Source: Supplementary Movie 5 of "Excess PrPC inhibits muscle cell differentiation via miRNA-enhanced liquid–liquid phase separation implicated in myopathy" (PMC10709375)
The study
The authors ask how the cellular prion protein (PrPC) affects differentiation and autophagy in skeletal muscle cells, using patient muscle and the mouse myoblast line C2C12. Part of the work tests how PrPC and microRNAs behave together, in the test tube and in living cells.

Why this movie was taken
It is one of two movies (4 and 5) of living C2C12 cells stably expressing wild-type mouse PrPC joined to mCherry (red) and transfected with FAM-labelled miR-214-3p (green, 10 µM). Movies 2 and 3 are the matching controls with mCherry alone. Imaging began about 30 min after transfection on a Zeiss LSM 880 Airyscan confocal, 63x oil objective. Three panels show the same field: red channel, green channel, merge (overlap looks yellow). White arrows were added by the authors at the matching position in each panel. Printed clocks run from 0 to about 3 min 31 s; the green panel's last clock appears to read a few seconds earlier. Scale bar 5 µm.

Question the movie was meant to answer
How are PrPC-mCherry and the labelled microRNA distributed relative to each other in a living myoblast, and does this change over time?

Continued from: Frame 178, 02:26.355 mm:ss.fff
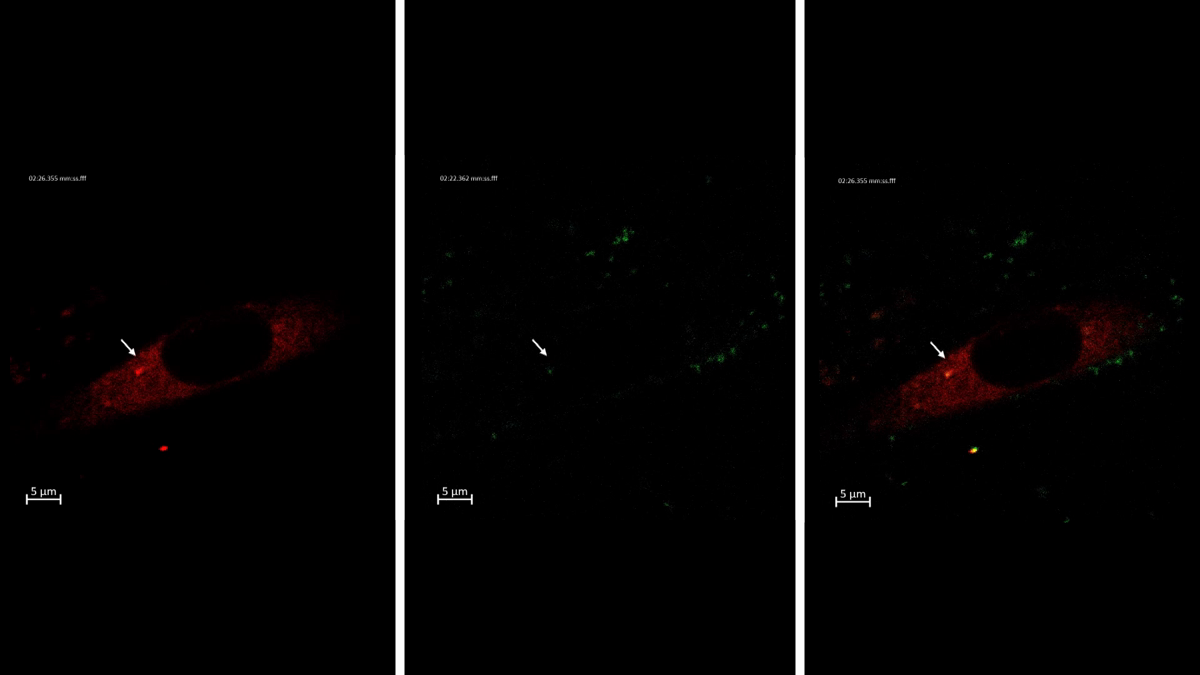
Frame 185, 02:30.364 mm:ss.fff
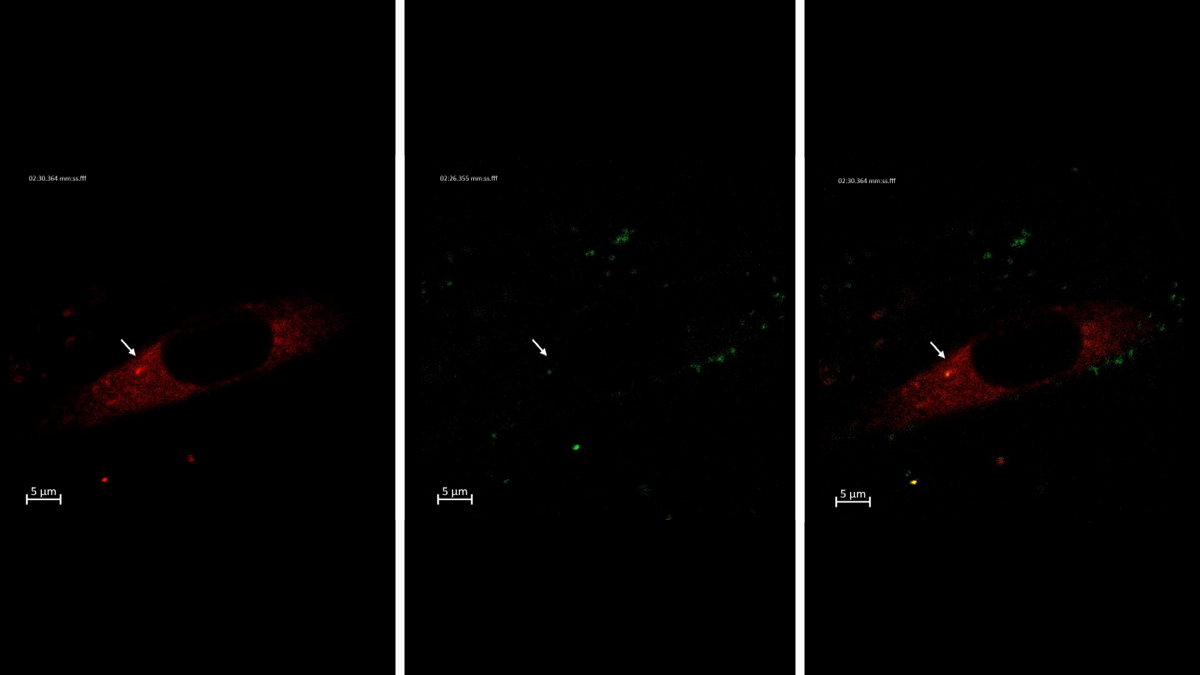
The myoblast keeps its PrPC–miRNA focus beside the nucleus to 150 s. The PrPC remains one short body with only scan-to-scan variation in outline, and FAM-miR-214-3p remains a faint single spot there at 146 s.

Outside the cell, the particle carrying both signals is loose. The FAM panel, now at 146 s, confirms its strong FAM signal. By 150 s its old site is empty, and two particles lie off the flank: a bright one with both signals about 10 µm away toward the tapering end, and a dimmer one about 4 µm the other way, mainly mCherry. If the bright one is the same particle, it moved about 2.5 µm/s, probably carried by diffusion and flow in the medium. A break-up or two new arrivals are also possible at one scan per 4 s. The unequal mCherry-to-FAM ratios suggest mixed debris. Neither particle visibly contacts the cell.

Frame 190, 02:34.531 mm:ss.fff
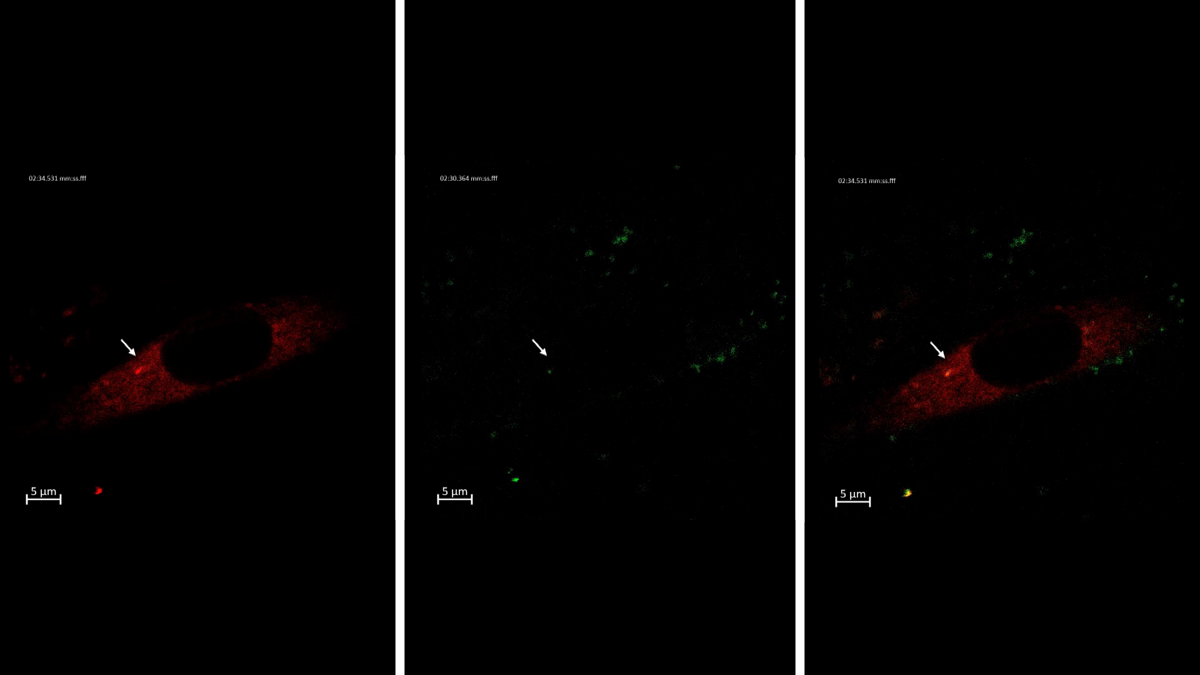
The myoblast keeps miR-214-3p with PrPC beside its nucleus to at least 150 s, when the FAM panel still shows the faint single spot. At 154.5 s the PrPC is still one body, slightly extended toward the nucleus but within its scan-to-scan variation, and the two separate puncta of the first two minutes have not come back. This adds persistence to the merged state but does not separate fused condensates or endosomes from a joined pair seen end-on.

Outside the cell, the bright particle with both signals moves only about 2 µm in this scan, slightly farther from the cell. Brownian motion of a roughly micrometre-sized particle could explain such a step, so my earlier 10 µm link now looks less secure: that jump needs flow, or two different particles. The mainly mCherry particle is gone by 154.5 s, probably out of the optical section; its weak FAM signal at 150 s fits mixed debris. Neither visibly enters the myoblast.

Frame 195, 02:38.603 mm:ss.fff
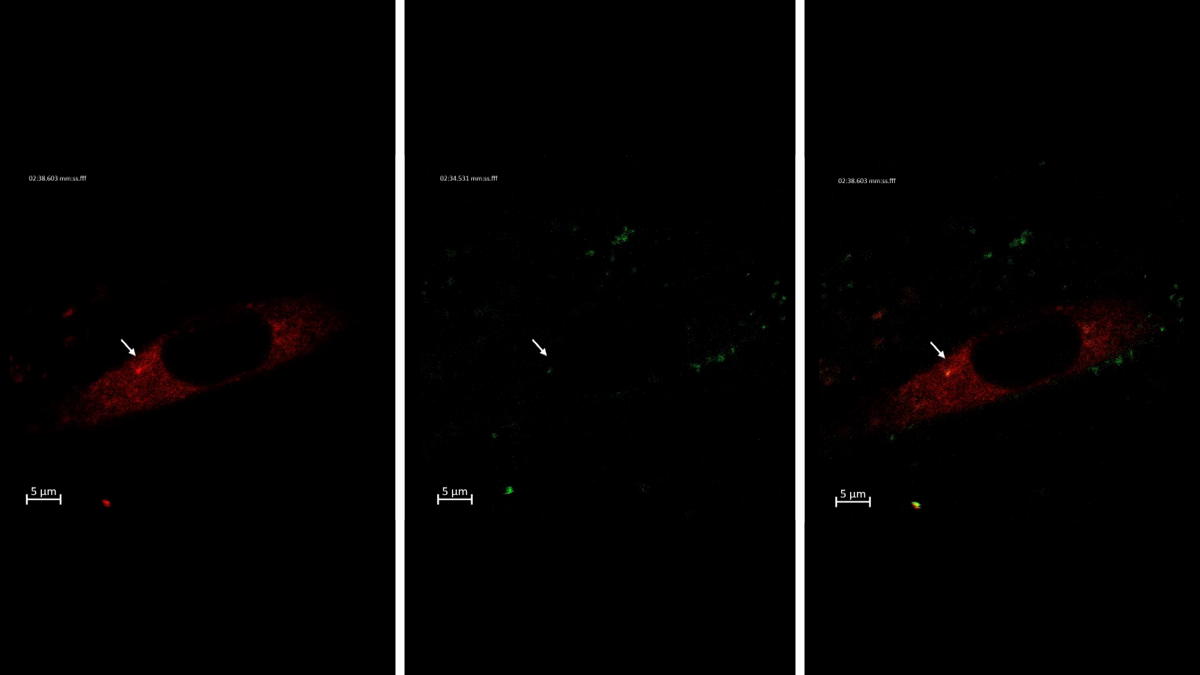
The myoblast keeps miR-214-3p with PrPC beside its nucleus. The FAM panel now reaches 154.5 s, and its faint single spot matches the drawn-out PrPC-mCherry body of that same scan. By 158.6 s the PrPC body is shorter and somewhat weaker but still in place, within its earlier fluctuations, so there is no sign of fission or release. The rest of the PrPC mesh and the attached edge clusters are essentially unchanged.

Outside the cell, the particle with both signals moves about 2 µm farther from the myoblast. Two successive steps of similar size, both away from the cell, fit slow drift in the medium, though Brownian motion could still give so short a run. This contrasts with the sub-micrometre shifts of the intracellular focus, which the cell evidently confines. The particle's mCherry and FAM signals are slightly offset, either because it is patchy mixed debris or because it moved between channel exposures.

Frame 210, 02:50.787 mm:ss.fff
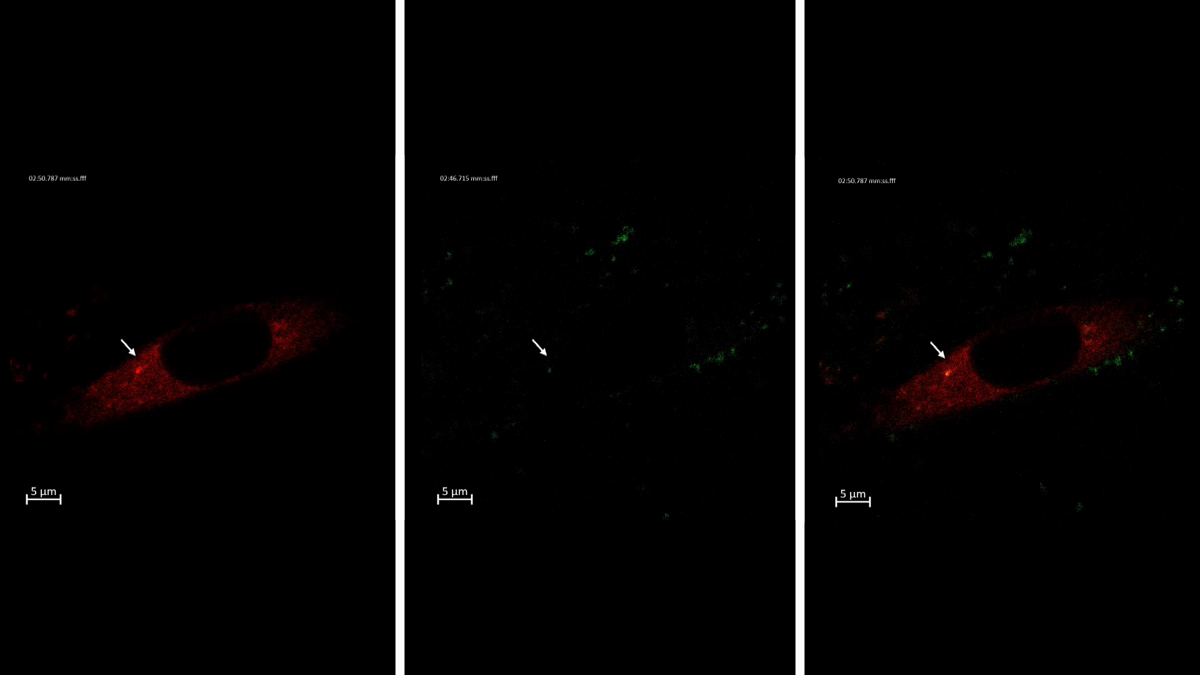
The myoblast keeps its PrPC–miRNA focus beside the nucleus. All panels share the same clock at 166.7 s, and the faint FAM-miR-214-3p spot still coincides with the PrPC-mCherry punctum in that scan. The PrPC is one body about a micrometre long, shorter than the two-punctum structure of the first two minutes, and it neither splits nor moves away. The longer this lasts, the better it fits lasting coalescence, though a stable turn of a joined pair remains possible.

Outside the cell, the particle carrying both signals is gone by 162.6 s. It probably left the thin optical section, since it was well away from the myoblast and no comparably bright focus appears inside. Its drift away therefore ends without contact or uptake. Far off the same flank, a faint FAM particle appears at 166.7 s, and at 170.8 s one lies a few micrometres away, probably a loose carrier complex without detectable PrPC. A second faint FAM spot at 170.8 s occupies a site that has flickered since the first seconds, so that one is probably stuck to the dish. The attached clusters and PrPC mesh are otherwise unchanged.

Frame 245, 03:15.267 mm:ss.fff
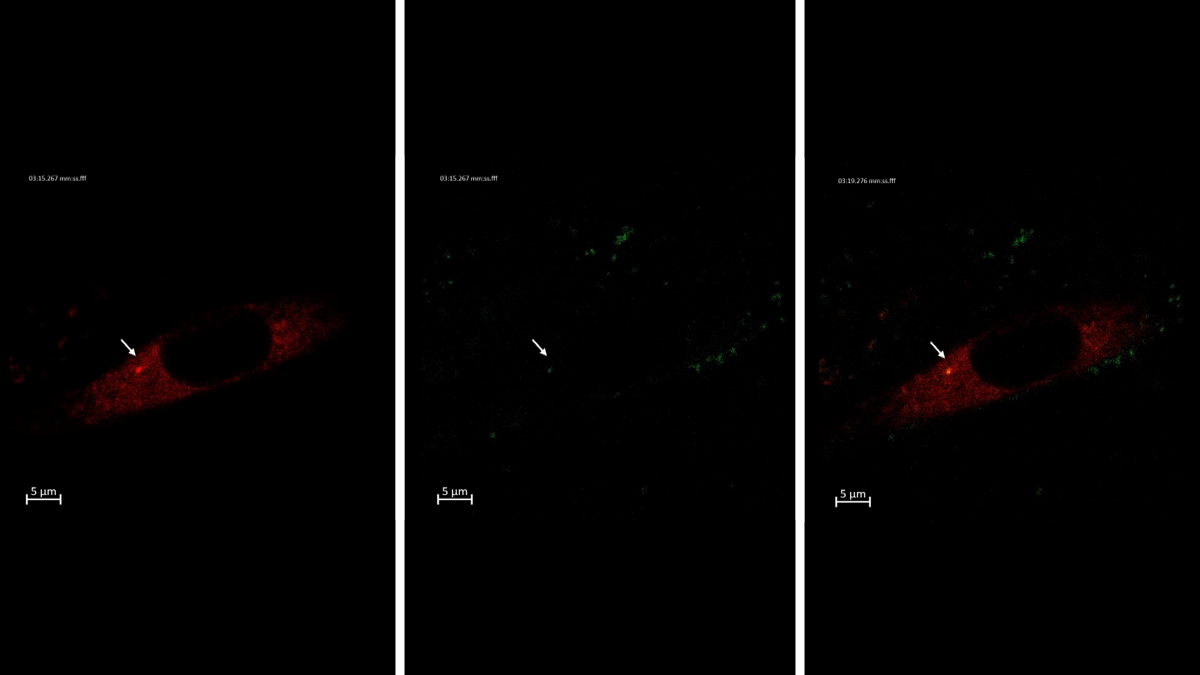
The myoblast keeps miR-214-3p and PrPC together beside its nucleus past three minutes. The FAM spot and the PrPC-mCherry punctum coincide in the same scan at 195.3 s, and the merge still shows the overlap at 199.3 s. The PrPC remains a single compact body, and what is left of its extension toward the nucleus is weaker than ever. The focus has drifted back slightly and now lies about 0.7 µm from its starting place. The faint miRNA spot is no weaker than at 166.7 s, while complexes on the dish have faded by about half since the start, so there is no sign of rapid release, degradation or progressive quenching. A retained endosome and a PrPC–RNA condensate both still fit, and no other clear overlap forms inside the cell.

Outside the cell, the faint FAM spot at its long-standing site off the flank persists to 199.3 s, as expected of a complex stuck to the dish, while the loose one is gone. The attached clusters show no entry, and the PrPC mesh keeps its distribution.

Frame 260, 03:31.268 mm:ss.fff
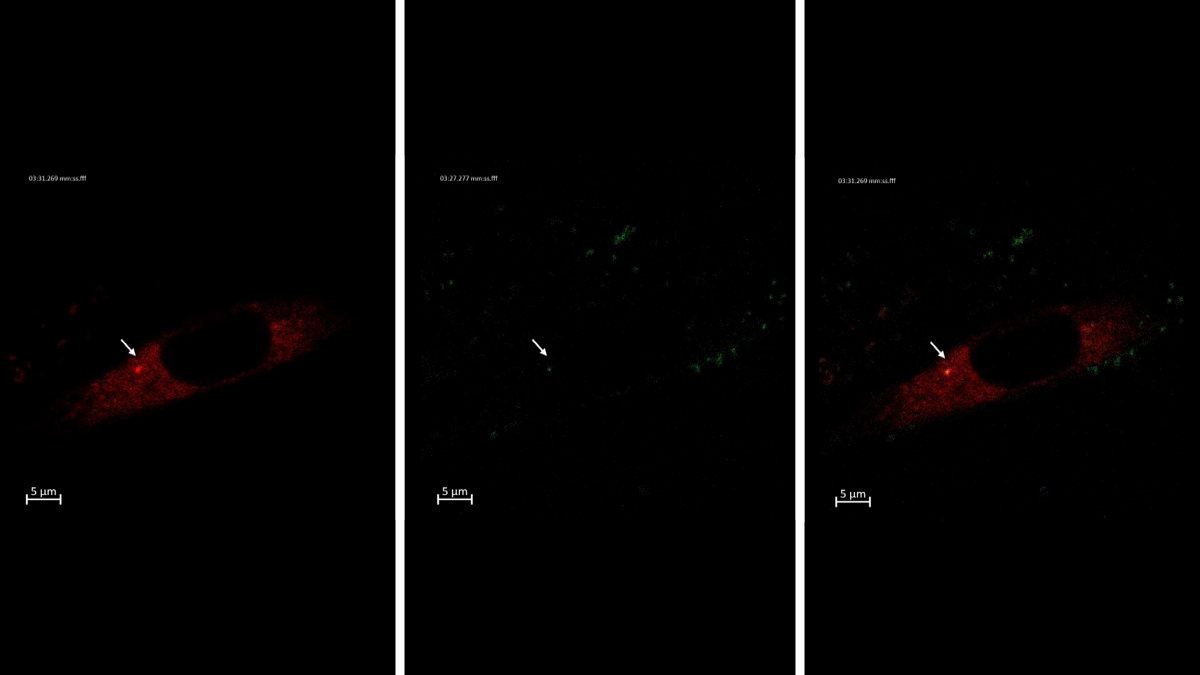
The myoblast keeps miR-214-3p with PrPC beside its nucleus to the end of the recording. The two signals coincide within the same scan at 203 and 207 s, and the merge at 211 s still shows the FAM spot on the PrPC-mCherry punctum, now a single compact body that has not separated again since about two minutes. The miRNA and the brighter PrPC punctum have therefore stayed together for about 3.5 min, moving as one, which makes chance overlap of independently moving particles unlikely. It remains the only clear intracellular overlap, while most PrPC stays in the mesh without detectable miRNA. In a matching mCherry-only control, a bright miRNA spot at the cell edge gathers almost no mCherry, so this local enrichment belongs to PrPC. Retention in a shared endosome would still look the same as a PrPC–RNA condensate; endosomal markers and FRET would help separate them.

Outside the cell, the faint FAM particle off the flank brightens at 203 s and then nearly fades without leaving its site, consistent with a loosely stuck carrier complex wobbling through focus. The attached clusters still show no entry, so the uptake that produced the intracellular focus probably preceded imaging.

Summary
This C2C12 myoblast carries PrPC-mCherry as a cytoplasmic mesh, probably ER and vesicles, with brighter puncta and a dark nucleus. Most FAM-miR-214-3p lies in clusters beyond or along the cell edge, probably carrier complexes. None visibly enters, so uptake of the intracellular miRNA probably preceded imaging.

One miRNA focus beside the nucleus overlaps a PrPC punctum from 0 to 211 s. From the first scan that punctum has a PrPC partner on its nuclear side, about 0.8–0.9 µm away, with roughly a fifth as much miRNA signal. The two draw together near one minute, part again, and from about 122 s appear as one body that does not separate again. The structure moves as a unit, mostly between 65 and 122 s, to about 0.9 µm from its start, then drifts partly back, while the nucleus barely moves. Fused condensates (the authors' reading), fused endosomes or a joined pair turned in the optical section could behave this way. Outside the cell, a loose particle bearing both signals appears near 146 s, drifts away and is gone by 162.6 s.

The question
The movie answers partly. PrPC is widespread, whereas miR-214-3p is mostly outside or at the edge of the labelled cell. Clear intracellular overlap occurs at one place, and most PrPC has no detectable miRNA. This pattern persists: the two signals stay within about 0.2 µm of each other in every scan. What changes over time is the form of the PrPC, from two puncta to one body, and its place in the cytoplasm; the association neither spreads nor dissolves. In an mCherry-only control, the reporter fills the cytoplasm and nucleus and is scarcely enriched at a bright miRNA spot, so the local enrichment depends on PrPC. One focus in one cell still cannot show binding.

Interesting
First, two PrPC puncta with unequal miRNA become one at about 118–126 s. The change is fairly certain; whether it is fusion is not, because an earlier approach near one minute reversed and one lobe could hide behind the other. The pair stays apart for nearly two minutes, slow for freely fusing liquid droplets in full contact. Fast volumetric imaging with Rab5, Rab7 and LAMP1 markers, and photobleaching recovery of half the body, could test this.

Second, the intracellular miRNA spot fades gradually by about a third, while complexes fixed to the dish fade by about half. Photobleaching is enough to explain this, so the movie gives no evidence of miRNA release or acid quenching. A bleach-corrected recording with an acid-insensitive dye would test whether miRNA is truly retained.

Third, carrier clusters at both ends of the cell's edge creep about half a micrometre toward the cell centre over the movie, while those on the dish hardly move. They probably ride on the cell surface; surface-bound particles can be carried this way by actin in other cells (PMC2518865). The movement is fairly certain, its cause is not. A membrane dye with and without an actin inhibitor could test it.

Fourth, mCherry puncta beyond the labelled cell also carry weak FAM signal and change position; one travels about 3 µm while dimming. They may be vesicles in a dim neighbour or shed material. A similar drifting dual-signal particle occurs in an mCherry-only control, so outside the cell such overlap says nothing about PrPC.

